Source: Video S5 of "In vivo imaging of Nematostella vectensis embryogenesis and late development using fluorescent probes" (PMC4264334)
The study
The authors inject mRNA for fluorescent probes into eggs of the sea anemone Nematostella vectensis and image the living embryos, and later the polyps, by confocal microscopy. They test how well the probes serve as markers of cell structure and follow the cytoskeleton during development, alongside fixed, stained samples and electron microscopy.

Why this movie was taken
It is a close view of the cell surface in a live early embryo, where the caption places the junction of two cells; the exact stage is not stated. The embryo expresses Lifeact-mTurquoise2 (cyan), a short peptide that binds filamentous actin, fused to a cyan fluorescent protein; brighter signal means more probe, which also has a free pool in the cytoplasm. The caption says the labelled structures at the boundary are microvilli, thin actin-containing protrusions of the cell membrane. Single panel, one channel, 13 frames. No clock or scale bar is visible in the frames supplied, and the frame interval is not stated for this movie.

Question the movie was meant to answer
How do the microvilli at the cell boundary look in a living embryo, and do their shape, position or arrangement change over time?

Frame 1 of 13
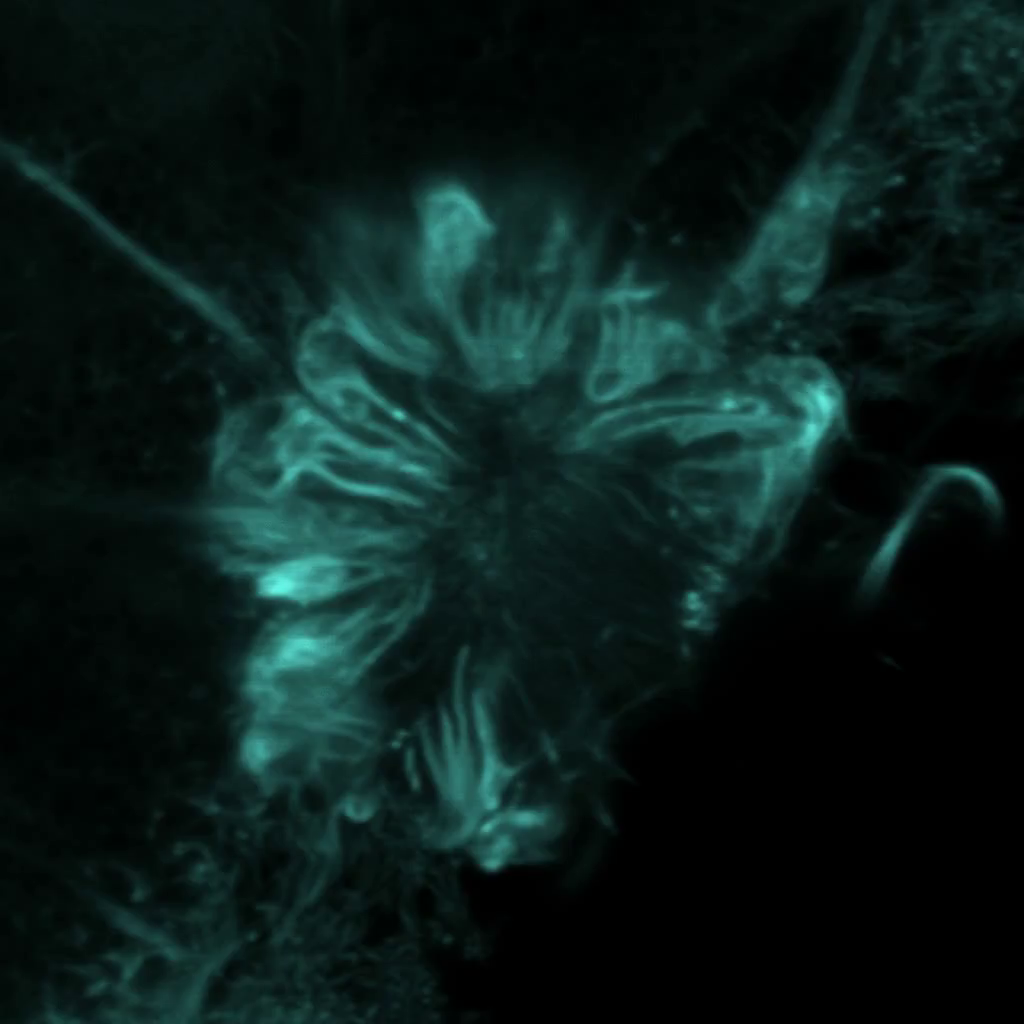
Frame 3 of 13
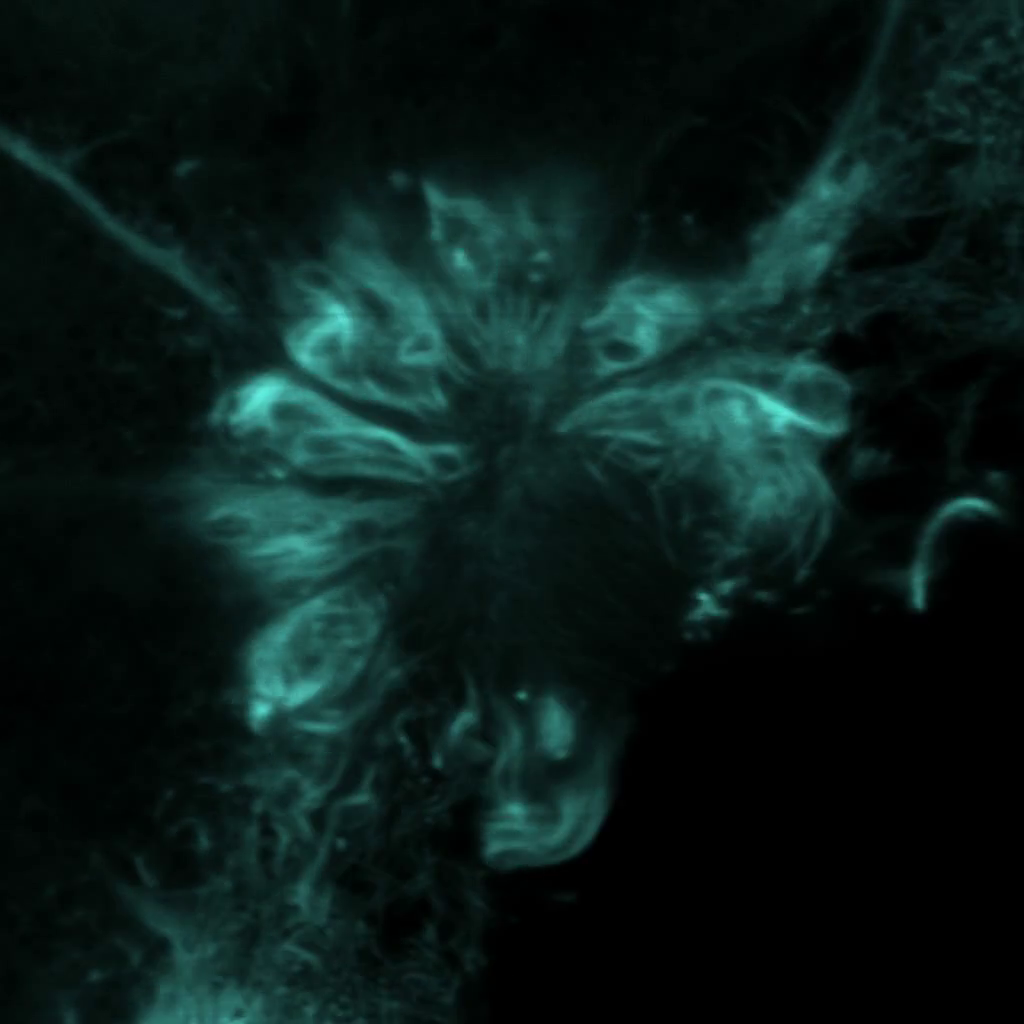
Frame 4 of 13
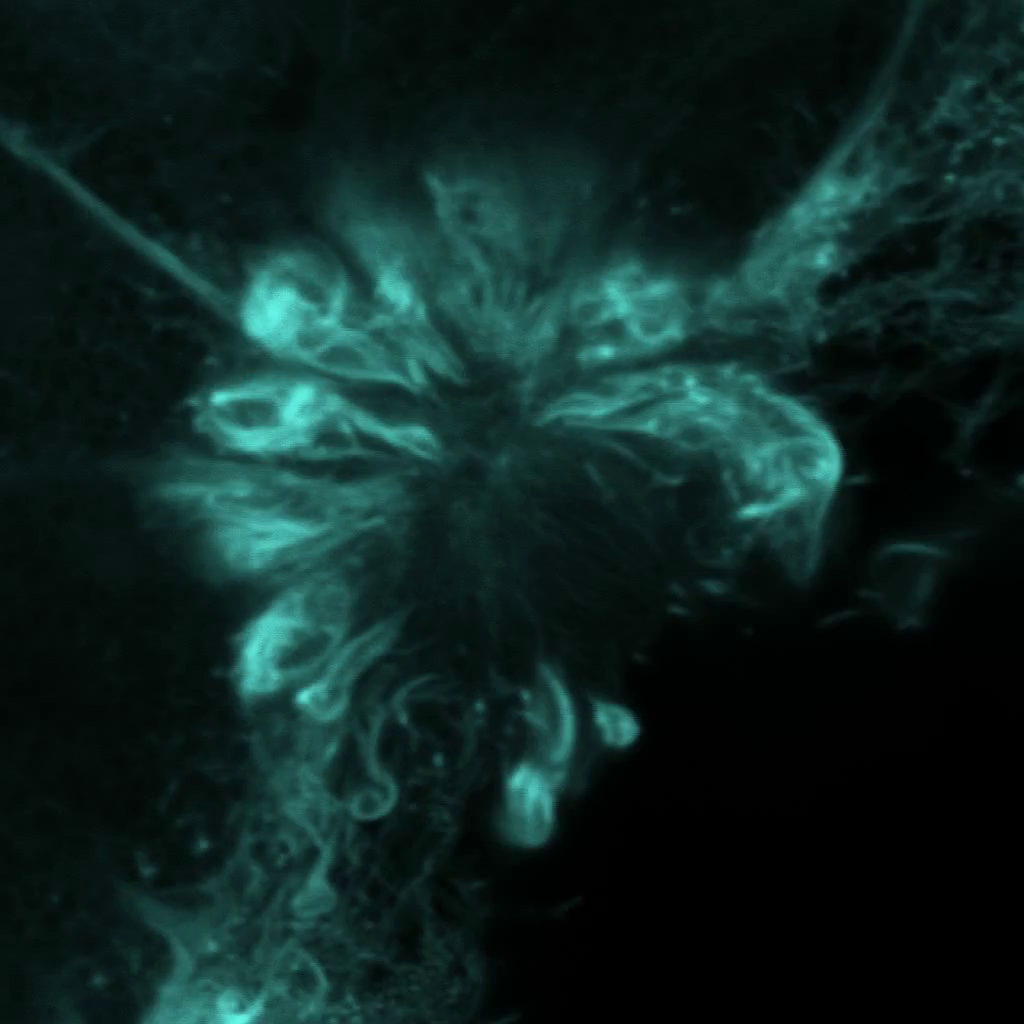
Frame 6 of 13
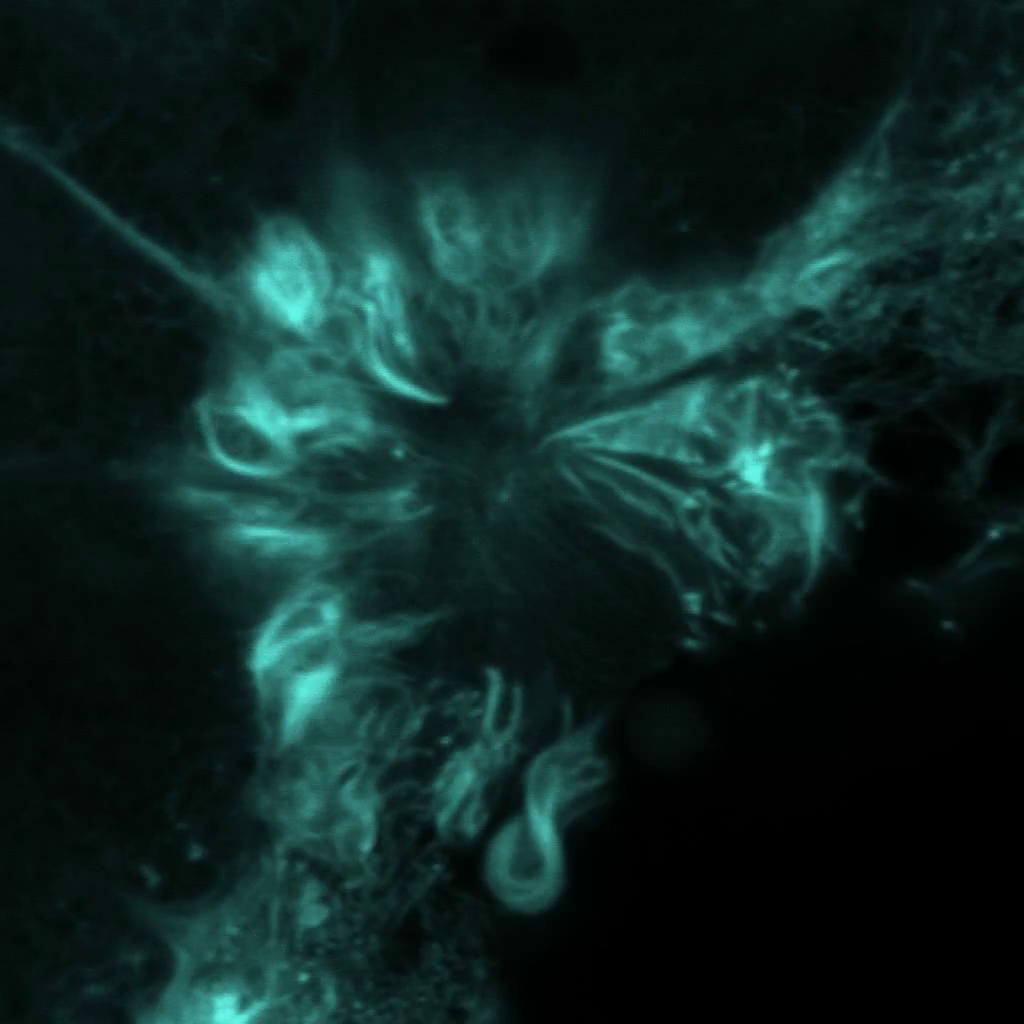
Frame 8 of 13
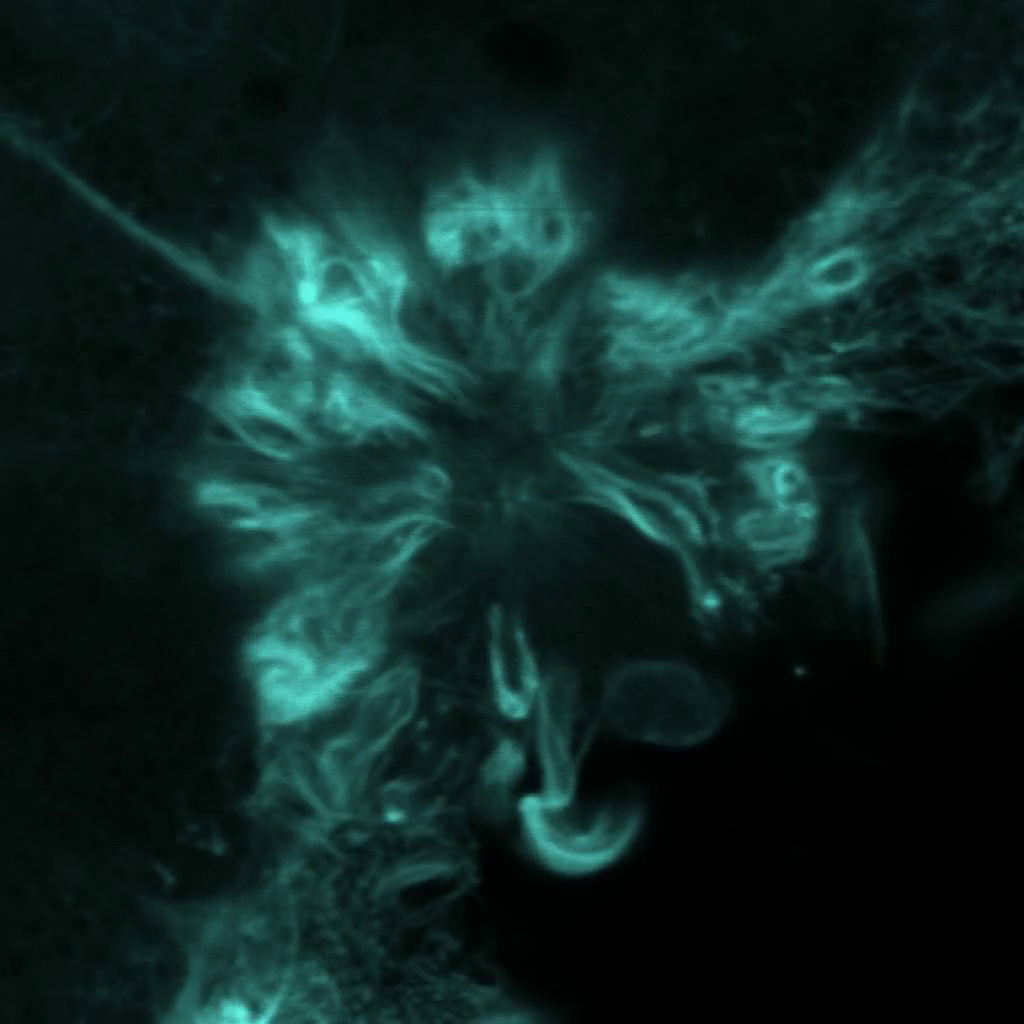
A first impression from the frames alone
The tufts may be anemone egg 'spires' (bundled microvilli) that persist after cleavage and are actively mobile. Frames: fingers are not evenly spread but gathered into discrete tapered tufts, which zip, splay and coil out of step with one another. Knowledge: some sea anemone eggs are described, mainly from fixed material, as carrying spire-like clusters of long actin-filled microvilli. Inference: if these tufts are the same structures, the movie shows that spires are reversible assemblies. Possible roles are storing membrane for cleavage, letting neighbouring surfaces interlock, or moving fluid at the surface. The background calls them only microvilli and gives them no function.

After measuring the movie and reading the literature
Moving tufts of microvilli on anemone embryos
In one live sea anemone embryo, the long actin fingers where cells meet are gathered into tufts that bend and change shape without common timing, and smaller tapered tufts stand on the outer surface of one other embryo, but nothing here tests whether they are inherited egg 'spires'.

Three tests that the spire idea needs cannot be run on these files: imaging from egg through first cleavage, three-dimensional tracking of single fingers, and an actin-inhibited or dead control. Spire origin, exchange of members and active motion are therefore untested.

What is seen is narrower. In one living embryo, at one junction, long actin-labelled fingers gather into tufts around a dim, faintly striated centre: 5-9 angular peaks in 13 of 13 frames, visible as combs, cones and whorls. The lower tuft goes from comb to bent bundle, loop and crescent; a stalk with a bright knob later occupies the place. Its neighbours turn from combs into whorls. Seven sectors have no common timing on average (correlations 0.05 and -0.02), although single pairs reach 0.87. This confirms the observation of mobile tufts out of step. It does not show one tuft opening and closing with the same members.

Several measurements went the other way. Texture did not separate cleft from free surface, and the cell boundary drifts too. Finger counts show no clear splay-to-zip trend. Brightness steps between frames 3 and 4. Fluid or neighbouring cells may push flexible bundles.

The reader's own refuting result, tufts only at junctions, is not what one other embryo shows: in Video S4 tapered, tent-like tufts stand on the free rim and change shape, with 22-29 rim peaks in five of six sampled frames and 11 in the sixth. They are smaller, and their link with the cleft tufts is inferred. Video S6 has a spiky rim too coarse to judge. So 1 of 2 usable movies repeats part of the finding.

Fixed images pull against large tufts: scanning EM in Fig. 5B looks like an even pile, and phallacidin shows a continuous rim with bright clefts. Preparation and printed resolution may hide tufts, or large tufts form mainly where surfaces meet. A bleb-like body joined by a thread to a tuft from about frame 6 leaves room for stress.

The source paper already reports 'microvillar actin bundles' with 'erratic swirling behavior' for this movie, unmeasured. Spires on anemone eggs are recalled from older work that searches could not retrieve; the nearest other paper opened, PMC9100012, concerns sea urchin eggs.

Verdict: real and mostly reported behaviour of a probably known structure. What remains is a measured description of tufts in one cleft and, separately, on one free surface. Origin, mechanism and function are open.

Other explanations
1. Junction-specific microvilli lengthened and crowded in a new furrow: 0.3 for the large tufts. For: the largest ring the cleft, with finer mesh beside it, and the even SEM pile. Against being the whole story: tapered tufts on the free rim in MOESM5.
2. Radial surface folds around a furrow: 0.1. For: radial convergence on a dim striated centre. Against: separate fingers, loops and stalks reaching into the medium.
3. Passive movement by fluid, embryo rotation or neighbouring cells: 0.35 for a large part of the motion; not excluded. For: the boundary drifts, and bundles at the free edge move most (16 px/frame). Against: low mean sector correlation, which local flow could also give.
4. Stress, pressing or Lifeact effect: 0.2 as contributor. For: a faint bleb-like body from about frame 6, joined by a thin line to a tuft. Against: probe-free phallacidin staining shows an actin-rich coat with bright clefts, though not tufts.
5. Focus change alone: 0.05. It does not explain gradual bending into loops, but can explain some appearance and loss.
(The rivals overlap, so figures do not sum to 1.)

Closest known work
Nearest, opened: PMC4264334 (the source; passages read): same bundles and swirling in the same movie. Left as new: arrangement in discrete tufts, lack of common timing between sectors, and tapered tufts on the free rim in Video S4; none proves spires. PMC9100012 (opened, passages read): sea urchin egg microvilli lengthen after fertilisation and thick F-actin bundles can form; differs in species, in mainly fixed or treated eggs, and no mobile tufts in the passages read. PMC9123889 (opened, passages read): filopodia of gastrulating Aurelia cells; internal and later. PMC3899209 (abstract only): actin hair bundles on Nematostella tentacles. From memory, a lead only: Schroeder 1982 and Dewel and Clark 1974 on spires or cytospines of actin-filled microvilli on anemone eggs; two searches did not find them.

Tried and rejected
Texture half-width, cleft against free surface: no separation, counts against a strong contrast. Flow speed as proof of active motion: boundary also moves. Finger counts as proof of splay then zip: no trend in the left sector, too coarse elsewhere. Upper-left phase correlation for drift: locked at 0 in some frames, replaced by tracking the boundary. Brightness as compaction: step at frames 3-4. Rim correlation as tuft lifetime: includes drift and uncertain interval. MOESM8 and MOESM9: polyps.

